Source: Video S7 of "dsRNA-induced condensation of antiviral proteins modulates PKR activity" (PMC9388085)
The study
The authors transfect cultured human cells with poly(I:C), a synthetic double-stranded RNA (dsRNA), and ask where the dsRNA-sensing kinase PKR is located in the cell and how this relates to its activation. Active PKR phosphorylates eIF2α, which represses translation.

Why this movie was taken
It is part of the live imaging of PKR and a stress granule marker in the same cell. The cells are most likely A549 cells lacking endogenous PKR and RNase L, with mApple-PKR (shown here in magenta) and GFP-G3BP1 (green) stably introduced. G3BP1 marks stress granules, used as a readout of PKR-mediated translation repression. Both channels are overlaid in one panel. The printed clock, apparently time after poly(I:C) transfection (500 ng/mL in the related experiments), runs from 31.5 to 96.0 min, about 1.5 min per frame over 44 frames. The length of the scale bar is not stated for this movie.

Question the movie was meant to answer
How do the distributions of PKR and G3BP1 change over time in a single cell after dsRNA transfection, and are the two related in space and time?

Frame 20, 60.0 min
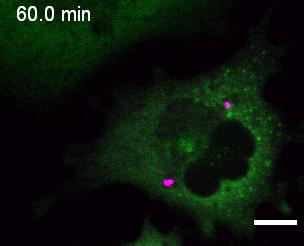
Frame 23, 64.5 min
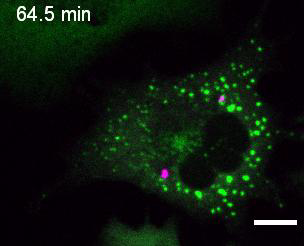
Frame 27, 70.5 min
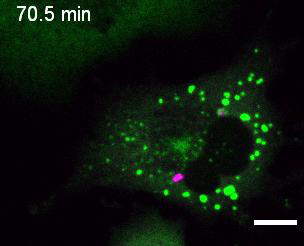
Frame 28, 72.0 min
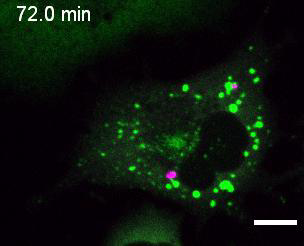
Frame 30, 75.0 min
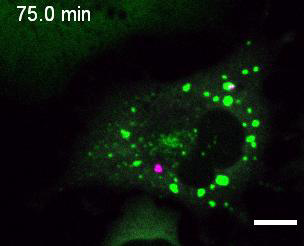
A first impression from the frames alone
A PKR cluster becomes uncoupled from stress granules, and a new cluster precedes a second wave. Frames: all granules are gone by 57.0 min while the first cluster stays bright. Granules return only after a second PKR cluster appears, then go again by 94.5-96.0 min with both clusters still present. Established: active PKR phosphorylates eIF2α, which drives granule assembly. Inference: a cluster may signal only for a short time after it forms and then become inactive or isolated from eIF2α, so cluster age matters more than cluster presence. The rival reading is a cell-wide phosphatase pulse that overrides clusters that are still active.

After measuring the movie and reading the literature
Old PKR cluster outlasts granules; new one precedes regrowth
In one human cell given synthetic double-stranded RNA, stress granules vanish while a PKR cluster stays bright, return about 3 minutes after a second cluster appears, then vanish again with both clusters present; the source paper reports this two-round sequence and offers the same two explanations.

What is seen. One cell responds twice to dsRNA. A PKR cluster appears at 34.5-36.0 min and granules follow at 39.0. Granules peak at 46.5 min, are falling by 49.5 and are gone by 57.0-58.5, while the cluster stays, equally large and near display maximum. A second, smaller cluster is visible at 57.0 but not at 55.5 min, even with red raised fivefold. Granules return at 60.0 min, peak near 72 and are gone by 93-96 with both clusters present. Focus loss or splicing does not explain this: diffuse G3BP1 recovers as granules dissolve, and frame differences are steady.

Counts. A cluster outlasts its granules in 2 of 2 cells filmed long enough (S7, S6). A cluster precedes granules in 5 of 5 onsets in 4 cells. The second round is 1 cell, with no other movie able to test it.

What is untested. Nothing here measures PKR activity, p-eIF2α or phosphatase, so the cause is open. Persistence shows only that a visible cluster is not enough to keep granules. Spatial measurements conflict. Between 51.0 and 54.0 min granules near the old cluster last longer, but the other three first-wave frame pairs are not significant. At 60.0 min the old cluster's surroundings lag behind almost all random cytoplasm, yet a granule-free control frame shows nearly as low a rank. The new cluster's surroundings are ordinary, so my earlier claim that the wave starts there is withdrawn.

Explanations. I put GADD34-type feedback first (about 50%, inference): in RNase L-lacking cells GADD34 is reported to promote disassembly of dsRNA-induced granules, though the same paper found those granules insensitive to ISRIB. Silencing of the old cluster gets about 30%. It gains from the source's Fig. 1F, where one of two foci in a cell is strongly p-PKR positive and the other is not, and from the statement that p-PKR varied between foci; their ages are unknown. Clusters as mere reporters of dsRNA entry get about 17%.

Novelty. The paper cites Video S7 for exactly this sequence and gives both explanations; Fig. 5B and Video S6 show clusters outlasting granules. Repeated granule rounds were scored earlier (PMC7008361), and a review describes granule oscillation (PMC11234502). PMC9086502 argues that clusters limit access to eIF2α. The finding is real but already in the source paper. The useful next step is p-PKR staining after live imaging, with clusters scored by age in many cells.

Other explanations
1) The old cluster becomes inactive or isolated (first reader; the paper's second explanation), about 30%. FOR: Fig. 1F poly(I:C) cell has two PKR foci, of which one is strongly p-PKR positive and the other shows no obvious p-PKR (1 cell, 4 h), and the text says p-PKR varied between foci; old-cluster surroundings lag at 60.0 min (1st percentile), and the left sector refills least (12,004 versus 49,202 and 78,486 at 63.0 min). AGAINST: focus age is unknown in Fig. 1F; the lag barely exceeds control noise; old-side granules survive longer in one first-wave interval; the second-wave loss near the old cluster (0.15 versus 0.68) is not significant; the paper did not see eIF2α or p-eIF2α excluded from foci, while PMC9086502 did.
2) Visible clusters only report dsRNA entry; the active PKR is diffuse or sub-resolution, about 17%. FOR: the new cluster is not a special origin of the second wave (47-66th percentile); in 7% of cells granules come first and about one third have foci without granules; less clustering gives more p-eIF2α in PMC9086502. AGAINST: first-wave granules are densest near the first cluster (85-95th percentile).
3) Artefact (focus, bleaching, splice), under 3%: checks.
4) Second cluster and second wave coincide by chance within free-running oscillation, under 10%: one event only, so it cannot be excluded statistically; S5's 10 min lag shows timing is loose.

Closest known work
PMC9388085 (opened): same movie, same observation, same two explanations; nothing substantial is left as new. PMC7008361 (opened): granules in RNase L-KO cells assemble, disassemble and reassemble after dsRNA, GADD34 promoting disassembly; the passages read do not image PKR clusters. PMC9086502 (opened): enduring PKR clusters that exclude eIF2α, with clustering proposed to limit signalling; no granule wave followed against cluster age in the passages read. PMC11234502 (opened, review): granules oscillate through eIF2α phosphorylation and dephosphorylation, citing PMC3873964 and PMC8942376, which I tried to open and could not. PMC3355096: search listing only. What is left: a 7-8 min lead of decline over the second cluster and weak spatial measurements, all in one cell.

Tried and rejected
My earlier reading that the second wave is centred on the new cluster (a check radial bins): dropped after the random-disc test (47-66th percentile). PKR loss from brightness: rejected, display maximum reached. First PKR threshold caught ringing at granules; replaced by smoothed spots of at least 8 px. Granule survival against distance: six frame pairs; for the old cluster only 51.0-54.0 min is clear after size adjustment. For the new cluster in late loss: raw p=0.04 at 82.5-87.0 min, p=0.09 after size adjustment. S6 as an independent second wave: rejected, it ends as its new cluster appears. A fixed 3 min lag: rejected, S5 takes 10 min.

